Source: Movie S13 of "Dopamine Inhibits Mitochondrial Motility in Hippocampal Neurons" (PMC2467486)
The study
The authors film mitochondria in axons of cultured rat hippocampal neurons (from E18 embryos, imaged at about 17–21 days in vitro) and test how dopamine, drugs acting on its D1 and D2 receptors, and serotonin affect mitochondrial movement.

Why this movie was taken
It is the untreated first hour of a four-hour recording of one axon segment, made before the D2 receptor agonist bromocriptine was added; later hours are in other movies. Mitochondria are red. The text says a red fluorescent protein was used for this experiment (lentiviral MitoTurboRFP), although the caption says EYFP. Widefield fluorescence, 63× objective, one frame every 10 s. The printed clock runs from 00:00:00 to 00:59:49, so about 1 h, although the caption says two hours. Scale bar 10 µm. The two blue lines are not explained; they probably outline the axon segment of interest. The paper does not say what the red objects outside them belong to.

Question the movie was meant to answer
How do mitochondria in this axon segment behave before any drug is added: which stay in place, which move, how far and in which direction?

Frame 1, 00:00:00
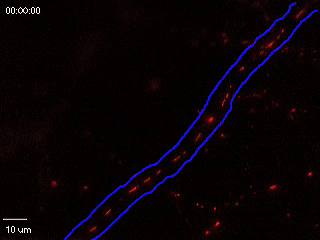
The mitochondria here lie in an axon of a mature cultured hippocampal neuron, labelled by a mitochondrial red fluorescent protein, so the cytoplasm and microtubules between them are unseen. Mitochondria supply ATP and buffer calcium locally, and an axon must distribute them far from the cell body. From other work, kinesin-1 carries them outward along the axon's uniformly oriented microtubules and dynein carries them back, with Miro and TRAK adaptors linking motor to organelle; anchors such as syntaphilin hold many in place, often near synapses. The study asks whether dopamine and serotonin signalling shifts this balance between moving and docked. This hour, before bromocriptine, provides the baseline.

At the start, this axon holds a single-file series of separate mitochondria, mostly short rods about 2–4 µm long with a few dots, spaced several micrometres apart over roughly 130 µm. The rods lie along the axon's path, as expected in a narrow process with parallel microtubules. They crowd together toward one end, and one rounder, brighter body midway could be a swollen mitochondrion or several overlapping. Mitochondria outside the outline probably belong to other neurites. One frame cannot separate docked from moving mitochondria, and without the cell body in view, outward and inward cannot be assigned.

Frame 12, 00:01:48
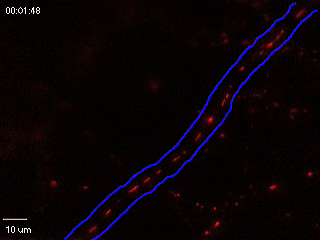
The axon's mitochondria are mostly holding position while one of them travels. Each rod and dot in the sparser half, and the rounder, brighter midway body, sits within about a micrometre of its starting place. In other neurons, motor-driven mitochondria run at roughly 0.1–1 µm/s, so a steady runner would have covered at least 10 µm. The still ones are therefore probably docked by anchors such as syntaphilin, though a paused mitochondrion looks the same over so short a time.

The exception is a dim, slightly out-of-focus mitochondrion in the crowded stretch. It emerges from the rod at the crowded end of the axon by 00:00:30 and runs about 10 µm toward the sparser half in roughly 30-40 s, near 0.25 µm/s, which is a motor speed. From about 00:01 it rests beside the docked pieces of the crowded stretch. Its arrival explains why the gaps there fill in and separate pieces now read as an almost continuous line. That is overlap with a newcomer as far as the label can tell; fusion is not shown.

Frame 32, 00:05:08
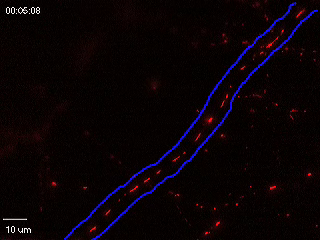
Most mitochondria in this axon remain parked: after five minutes, nearly every rod and dot, and the brighter midway body, holds its place and order to within about a micrometre. Brief pauses are now a less likely explanation for so many still organelles, and stable anchoring a more likely one. Any motors attached to them are probably inactive or outweighed by the anchors, but the label cannot show which.

The newcomer in the crowded stretch resumes at about 00:02:20, moves another 5 µm toward the sparser half by 00:03 and then merges with the brightest mitochondrion there. Behind it the line parts again, leaving a slender element about 6 µm long with a short piece separate at its end. A stop-and-go run that ends beside a docked organelle fits this better than defocus, although sharper focus from about 00:04 also makes all mitochondria look thinner and crisper.

In the sparser half, a small dot appears at the edge of the largest rod at 00:04:50 and within 10 s lies about a micrometre further out. A small mitochondrion probably slid out from beside the rod, on the side facing away from the crowded end, and it stays close by.

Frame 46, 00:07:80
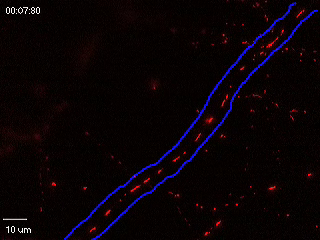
The axon's large mitochondria are still docked, but small ones now travel between them. The rods, the midway body and the long element in the crowded stretch, with its short end piece, keep their order and spacing.

At the sparser end, a dot first seen at about 00:05:50 jumps roughly 13 µm toward the crowded end in 20 s, about 0.7 µm/s, which only motors would produce. It arrives beside the small dots next to the largest rod and can no longer be told apart from them. A second, fainter and more elongated mitochondrion appears in the same gap at 00:06:30, pauses there for about 40 s, then moves on and merges with the next rod by the end. Both pass or reach docked rods without shifting them, so the tracks beside those rods are open.

Further along, the short rod two places beyond the largest one gains a faint dot at its end facing the crowded stretch. Faint signal also appears in the gap beyond the largest rod at about 00:07:10, probably another small mitochondrion slipping out from beside it; no earlier path can be followed there.

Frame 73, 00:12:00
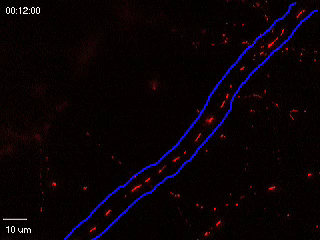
The axon now carries a sustained motor run from the sparser half past the midway body, while its large mitochondria stay docked. At 00:08:00 a faint dot leaves the rod next to the largest one and heads toward the crowded end. It passes three rods, goes by the midway body between about 00:09:30 and 00:09:50, and stops 10-15 µm beyond it, beside a small docked dot. The trip is about 50 µm in three minutes, averaging near 0.25 µm/s with pauses beside some rods. By the end it still sits against that dot, so a transported mitochondrion can also settle.

Behind it, a second small mitochondrion advances more haltingly. The elongated newcomer joins the dots beside the largest rod at about 00:08, and signal then bridges the gap to the next rod and emerges beyond it near 00:11. After 00:11:30 it lies against the short rod two places along, which therefore seems to lengthen from about 2 to 4 µm. Overlap with an arriving organelle explains this better than stretching; fusion is not shown.

Of the two dots beside the largest rod, one is drawn in by 00:09:00, and the other creeps 2-3 µm closer to the rod.

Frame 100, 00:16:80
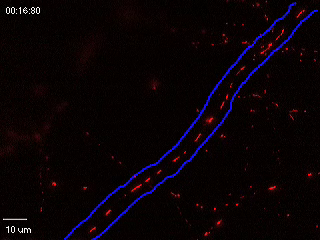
A small mitochondrion is now running the length of this axon toward the crowded end. It leaves the lengthened short rod after 00:12:20, which is why that rod is short again. It passes the rods beyond, goes behind the midway body at about 00:14, waits roughly 20 s before the next pair of rods, and passes them. By 00:16:20 it lies beside the short rod next to the crowded stretch, giving that rod a thin tail pointing toward the midway body. It covers about 50 µm in four minutes, near 0.2 µm/s on average, with runs and short waits, mostly beside docked mitochondria. The docked rods do not move as it goes by, so fusion with each of them is unlikely.

The crowded stretch is also rearranging. From about 00:12:30 a slender tip grows out from the brightest mitochondrion toward the sparser half, while the bright part itself stays where it was. The tip gains 2-3 µm and meets the small piece ahead by about 00:15. A gap opens behind the bright part at about 00:14, leaving a separate rod. A slender mitochondrion sliding slowly past the bright one fits this well, although stretching or fission remains possible. At 0.01-0.02 µm/s the tip is far slower than a motor run.

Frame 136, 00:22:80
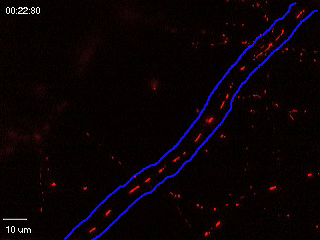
The axon now shows traffic in both directions among its docked mitochondria. The dot that had waited beside the largest rod departs after 00:16:20 and runs toward the sparser end. It passes the two outer rods and leaves the field by about 00:17:50, covering 23 µm in 90 s, about 0.25 µm/s. The traveller beside the crowded stretch continues the other way. From 00:17:00 it passes through the whole crowded stretch at about 0.3 µm/s, emerges at 00:18:20, waits some 30 s, and merges with the last rod from 00:19:10, with faint signal beyond it by 00:19:40. It was therefore probably carried nearly 100 µm in about eight minutes. Opposite runs suggest that both kinesin and dynein are working here.

Another dot slips out beside the largest rod at 00:16:40, on the side toward the crowded end, and waits against the next rod for several minutes. It moves off after 00:21:40 and reaches the short rod two places along by 00:22:30, lengthening it as the previous traveller did.

In the crowded stretch, the slender tip creeps 2-3 µm further toward the sparser half. A gap opens behind it near 00:22, so it is probably a mitochondrion of its own. The largest rod slips about 1 µm toward the sparser end; most others stay docked.

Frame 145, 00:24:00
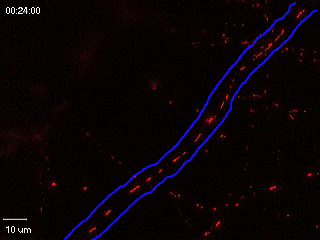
The axon again shows sustained motor transport: a small mitochondrion leaves the lengthened short rod and travels toward the crowded end. As the rod shortens, signal enters the next gap. A faint dot then appears beyond the next rod and its neighbouring dot, signal emerges past the rod before the midway body, and a dot ends just beyond that body. If these are one organelle, it covered about 27 µm in 80 s, between 0.3 and 0.4 µm/s. It slows where it merges with the rod near the midway body, then makes a final run of about 0.6 µm/s, suggesting motor runs with a brief pause.

This supports passing overlap over stretching or lasting fusion, because the rods it passes stay in place. Docked mitochondria evidently leave the microtubule tracks passable. Without known axon polarity, kinesin or dynein cannot be assigned. Outside the outline, another dot appears and moves about 5 µm in roughly 10 s, probably transport in another neurite.

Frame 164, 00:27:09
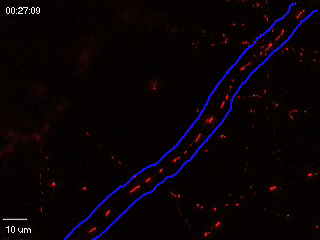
The axon's slow creeper has broken into a real motor run. The leading mitochondrion of the crowded stretch barely moves until about 00:26, then travels 5-6 µm toward the sparser half in the next minute. At about 0.1 µm/s, this is roughly ten times its earlier average. It ends touching or overlapping the short rod next along, forming a 5 µm line, and leaves a gap with a dot behind. Having moved as a unit, it was evidently separate from the mitochondria beside it, or had become so by fission. Its anchor probably gave way, letting motors win; whether it fuses or only overlaps is unresolved.

The small traveller's signal beyond the midway body is gone within 30 s, and its destination is unclear. Another small mitochondrion approaches from the sparser half instead: from about 00:24:20 it moves some 8 µm toward the crowded end in under a minute and reaches the rod before the midway body. At 00:26:20 a dot separates from that rod on the same side, a couple of micrometres back, and lingers. It is probably the same organelle, held up there and briefly pulled back. The other rods stay docked.

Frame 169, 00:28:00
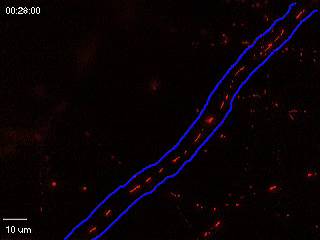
The former creeper now seems to be passing its docked neighbour in a stop-and-go run toward the sparser half. Within about 10 s the 5 µm line shortens to a compact rod of about 3 µm, as expected if the mobile mitochondrion slides alongside the short one. They stay together for roughly 30 s. Then, in the final 10 s, a slender end extends 2-3 µm beyond the rod's far side, while the opposite end stays near the rod's old position. That is about 0.2-0.3 µm/s, within motor range. Motors probably paused at the neighbour, then re-engaged. This favours transient overlap over fusion, although one joined organelle contracting and stretching would look similar.

The faint dot on the near side of the rod before the midway body disappears, and by the last 10 s one lies between that rod and the body. If it is the same small mitochondrion, it has turned back toward the crowded end, opposite to the larger traveller. The other rods and midway body remain docked.

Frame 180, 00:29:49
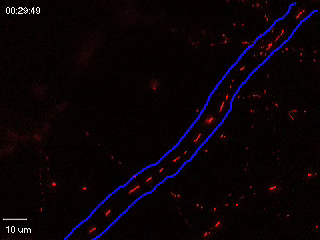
The former creeper is now clearly a motor-driven cargo, separate from the docked neighbour it had merged with. By 00:28:19 it has pulled clear as a slender mitochondrion of about 4 µm, leaving the short rod at its old place. That settles the earlier ambiguity: the two overlapped without lasting fusion, though a brief fusion and split cannot be excluded.

It then travels on toward the sparser half, passing two small dots that remain behind it, and reaches the next pair of rods around 00:29:00. It passes over the pair at a slightly slower but nearly steady pace, and by the end its front makes the rod nearest the midway body look longer. It covers about 16 µm in 100 s, near 0.16 µm/s, so docked mitochondria in its path hardly slow it.

The small dot beside the midway body lingers about a minute, edges back to the neighbouring rod at 00:29:10-00:29:20, and a similar dot then appears on the rod's other side, 9 µm from where it had waited. If it is the same organelle, it has reversed direction, as motor-driven mitochondria are known to do [PMC10296243]. The other mitochondria stay docked.

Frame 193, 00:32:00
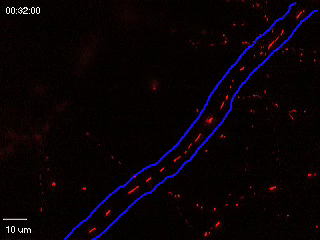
The former creeper is still being carried toward the sparser half, and it now passes both the midway body and the docked rod beyond it. At 00:30:09 a slender mitochondrion leaves the lengthened rod and reaches the body. It emerges on the far side by 00:31:00 as a thin line leading into the next rod, so passing the body takes under a minute, at about 0.2 µm/s. It merges with that rod and emerges beyond it by 00:31:30, then barely advances, stopping near a small dot. If this is one organelle, it has covered about 45 µm in six minutes, averaging 0.1-0.15 µm/s because faster runs alternate with slower stretches.

A compact dot already seen between the body and the rod at 00:30:30 is too small and too early to be the creeper; it is more likely the small shuttling mitochondrion, back toward the body.

The body and rods keep their places, so even the bulkiest docked organelle leaves a usable track. Motors probably stall or detach briefly, then re-engage.

In the crowded stretch, the gap between two pieces closes in the last 20 s, probably a small shift or extension; fusion is not shown.

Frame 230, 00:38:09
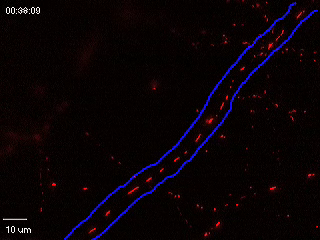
The former creeper completes its journey and leaves the field at the sparser end. Within a minute it has left the small dot where it had stopped, while the dot stays behind. It slides past the next rod, waits about 40 s just beyond it from 00:33:10, and then makes its fastest run. Between 00:33:40 and 00:35:10 it passes the short rod, its neighbour, the largest rod and the rod beyond, and by 00:35:30 it is at the last rod and out of view. That run averages about 0.4 µm/s with bursts above 0.5. From the crowded stretch it has covered roughly 100 µm in nine minutes. Each docked rod looks longer only while it passes and returns to size behind it, so lasting fusion is unlikely.

In the crowded stretch, the joined line separates from about 00:35, leaving a slender rod and a shorter, thicker, brighter mitochondrion. Its outer ends barely move, so the shorter one may have contracted or been overlapped by another. Brief contact explains this better than lasting fusion, though fission remains possible.

A faint dot also hovers beside the midway body, shifting only about 2 µm. The larger rods and the body stay docked, as they have for 38 minutes, confirming very stable anchoring.

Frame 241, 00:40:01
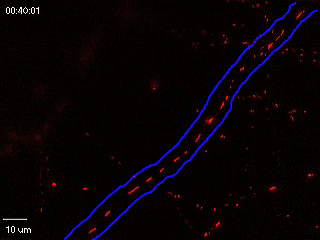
The axon is back in a quiet phase, with almost every mitochondrion docked and no run like the former creeper's in these two minutes. The rods, the midway body and even the two small dots the creeper passed keep their places. One of those dots probably arrived as a traveller near 00:11 and has barely moved since, so the same small mitochondrion can be cargo at one time and docked at another. Transport in this untreated axon therefore comes in episodes by a few organelles, probably when an anchor releases or motors engage, against a largely stationary population.

In the crowded stretch, the slender rod and the thicker mitochondrion beside it stay separate and hold their lengths. That stability supports two distinct organelles whose earlier joining was contact or overlap, though it cannot exclude a past fission.

The only clear change is the faint dot beside the midway body. At 00:38:20 it moves about 2 µm toward the crowded end and then disappears against the next rod. It has probably come to lie beside that rod, since a short hop in one frame is visible, but its identity within the rod's signal is lost.

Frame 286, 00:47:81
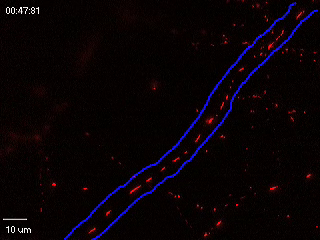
Transport in this axon resumes from the sparser end. A small dot enters at about 00:44 and moves some 18 µm toward the crowded end in under a minute, reaching the largest rod at 00:45. Signal then protrudes from that rod's far end for over a minute. Just before 00:47 a dot leaves the next rod and runs on about 11 µm in 30-40 s, 0.3-0.4 µm/s. These could be one organelle passing two docked rods, though its path beside them is hidden.

A larger, slender mitochondrion about 3 µm long follows. It enters beside the last rod at 00:46:20 and covers about 25 µm in 40 s, 0.6 µm/s, with one 9 µm step in 10 s. At 00:47:00 it stops against the largest rod, which then looks 6-7 µm long.

Before this, the largest rod shifts just under 1 µm toward the crowded end between about 00:41 and 00:44, and the short rod two places along shifts similarly while the rod between them holds still, so this is not drift of the whole field. Weak motor pulls against a compliant tether, or shifting of overlapped mitochondria, could explain it. A dot slides out from the rod beyond the midway body at 00:44 and settles beside the body.

In the crowded stretch, the thicker mitochondrion becomes slightly slimmer and longer, without evidence of fusion.

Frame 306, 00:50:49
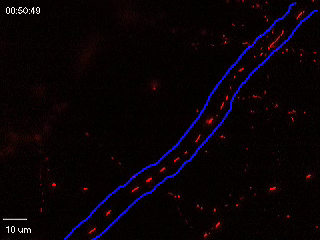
The mitochondrion that arrived from the sparser end is now passing along the docked rods, and a second one moves with it. By 00:48:39 signal bridges the largest rod and its neighbour in a thin, continuous line about 10 µm long, which lasts about a minute. At 00:50:00 the line parts. A slender mitochondrion then leads on from the neighbour and by 00:50:40 lies against the short rod beyond.

The labelled signal shows what was exchanged. The three rods together gain roughly as much as the arriving mitochondrion carried, so it has stayed among them. The largest rod itself ends shorter, about 3 instead of 4-5 µm, having lost a similar amount, while the neighbour and the short rod have each gained about that much. The largest rod was therefore probably two overlapping mitochondria, one of which motors carried off; fusion followed by fission could also produce this.

Further along, the small dot continues toward the crowded end, passes the midway body at about 00:49 and stops just beyond it at 00:49:40, about 25 µm in two minutes. In the crowded stretch, the slender rod and its neighbour again form one line, with no proof of fusion. The midway body and most other rods stay docked.

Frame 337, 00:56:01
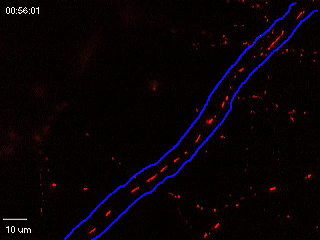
The rod next to the largest one, toward the crowded end, now extends along the axon while its rear stays in place. It is about 3 µm long at first and starts to elongate at about 00:52. By 00:53:19 a thin tail reaches toward the crowded end, bringing it to 5-6 µm. The tail nearly meets the following short rod, but the gap persists. By the end the rod is more even in width, about 5 µm long. This rod had just gained about one mitochondrion's worth of signal, so the extension is probably one overlapped mitochondrion sliding partly clear of another; stretching against an anchor would look similar. The tip advances at only about 0.05 µm/s, slower than a typical run. The largest rod itself stays short and still, at about 3 µm.

The following short rod also gains a tip of about 1.5 µm on the same side from 00:55.

Between the midway body and the crowded stretch, a small mitochondrion appears beside a docked dot at 00:51:50. From 00:52:30 it runs toward the crowded end, covering about 12 µm from that dot by 00:53:10, pauses about half a minute and then merges with the crowded stretch. Most others stay docked, and the joined line in the crowded stretch persists.

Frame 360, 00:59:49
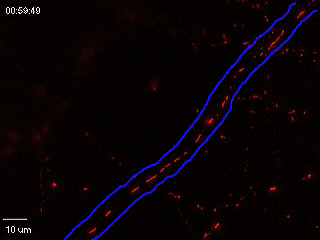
The axon ends its untreated hour with most mitochondria docked and one local rearrangement. By 00:57 the short rod two places beyond the largest one, toward the crowded end, has become two short pieces. The rear piece keeps the rod's old place, while the front one lies 1-2 µm ahead. They hold that spacing for two minutes, then the gap narrows by the end, leaving a slender, nearly continuous line about 5 µm long. A slender mitochondrion joined this rod at about 00:50:40 and raised its signal, so two overlapping organelles sliding apart is the simplest reading; fission would look the same.

The rod between this one and the largest keeps its new length, so its extension was not a brief recoil. A small dot beside the midway body persists. At 00:58 another dot emerges from the crowded stretch and moves some 12 µm outward to the far edge of the field by 00:59:10, near 0.2 µm/s. It may be the small mitochondrion that entered the stretch before 00:54, but its passage through is hidden.

The baseline is therefore a stable, mostly anchored population threaded by repeated stop-and-go runs in both directions. Any change after bromocriptine must be judged against how uneven this hour already was.

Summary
Motors carry mitochondria along axonal microtubules, while anchors hold others where ATP and calcium buffering are needed. Neither is labelled here, so their roles are inferred. In this axon, most mitochondria, including the bulky midway body, stayed within about 1-2 µm for the hour. Small or slender ones repeatedly travelled between them. In the first three minutes one moved about 15 µm from the crowded end into the crowded stretch. Between 00:08 and 00:11 one ran about 50 µm toward the crowded end and settled beside a docked dot. Another followed, crossed almost the whole segment and reached its far end near 00:19:40. A dot left the other way at about 00:17. A further one ran toward the crowded end past the midway body at 00:22-00:24.

A slender mitochondrion crept out of the crowded stretch from about 00:13, broke into a run after 00:26 and left the field at the sparser end by 00:35:30, some 100 µm away. The axon was quiet around 00:39. From 00:44 new mitochondria entered at the sparser end. One about 3 µm long joined the largest rod at 00:47, and content then shifted along three neighbouring rods toward the crowded end.

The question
The movie answers this well for staying and moving. Most mitochondria stay in place, as the straight traces of the rods and midway body through all 360 frames show. At least ten runs longer than 10 µm occurred, from about 10 to 100 µm, if broken tracks are joined where they line up. More went toward the crowded end than toward the sparser end (about nine against three). Runs reached roughly 0.2-0.9 µm/s, separated by pauses, often beside docked mitochondria. Other movements were shifts or extensions of a few micrometres.

Outward and inward cannot be assigned without the cell body. Exact counts are uncertain because identity is lost whenever a traveller overlaps a docked rod. One axon segment cannot define a typical baseline.

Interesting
1. A mitochondrion crept at about 0.01-0.02 µm/s before running at 0.1 µm/s or more, and ran fastest, about 0.4 µm/s, near the end of its trip. Its anchor may have yielded gradually before motors won. I am fairly sure of the sequence but not the cause. Faster imaging with labelled syntaphilin, with and without its knockdown, would test this.

2. Moving mitochondria passed docked ones, including the midway body, without visibly displacing them, yet often waited beside them. Docked organelles may occupy only some of the microtubule tracks. Brief fusion and fission could also exchange contents. Photoactivating a matrix marker in the traveller would reveal any transfer, and super-resolution imaging could show the separate tracks.

3. Docked and moving are not fixed classes. One traveller settled near 00:11. A mitochondrion that arrived at 00:47 stayed among three rods, whose total signal rose by about its own amount, while the largest rod lost a similar amount to its neighbours. A single rod can therefore probably be several overlapping mitochondria. I am confident of the signal change, not of whether fusion and fission took part. Outer-membrane and matrix labels with Drp1 inhibition could separate these.

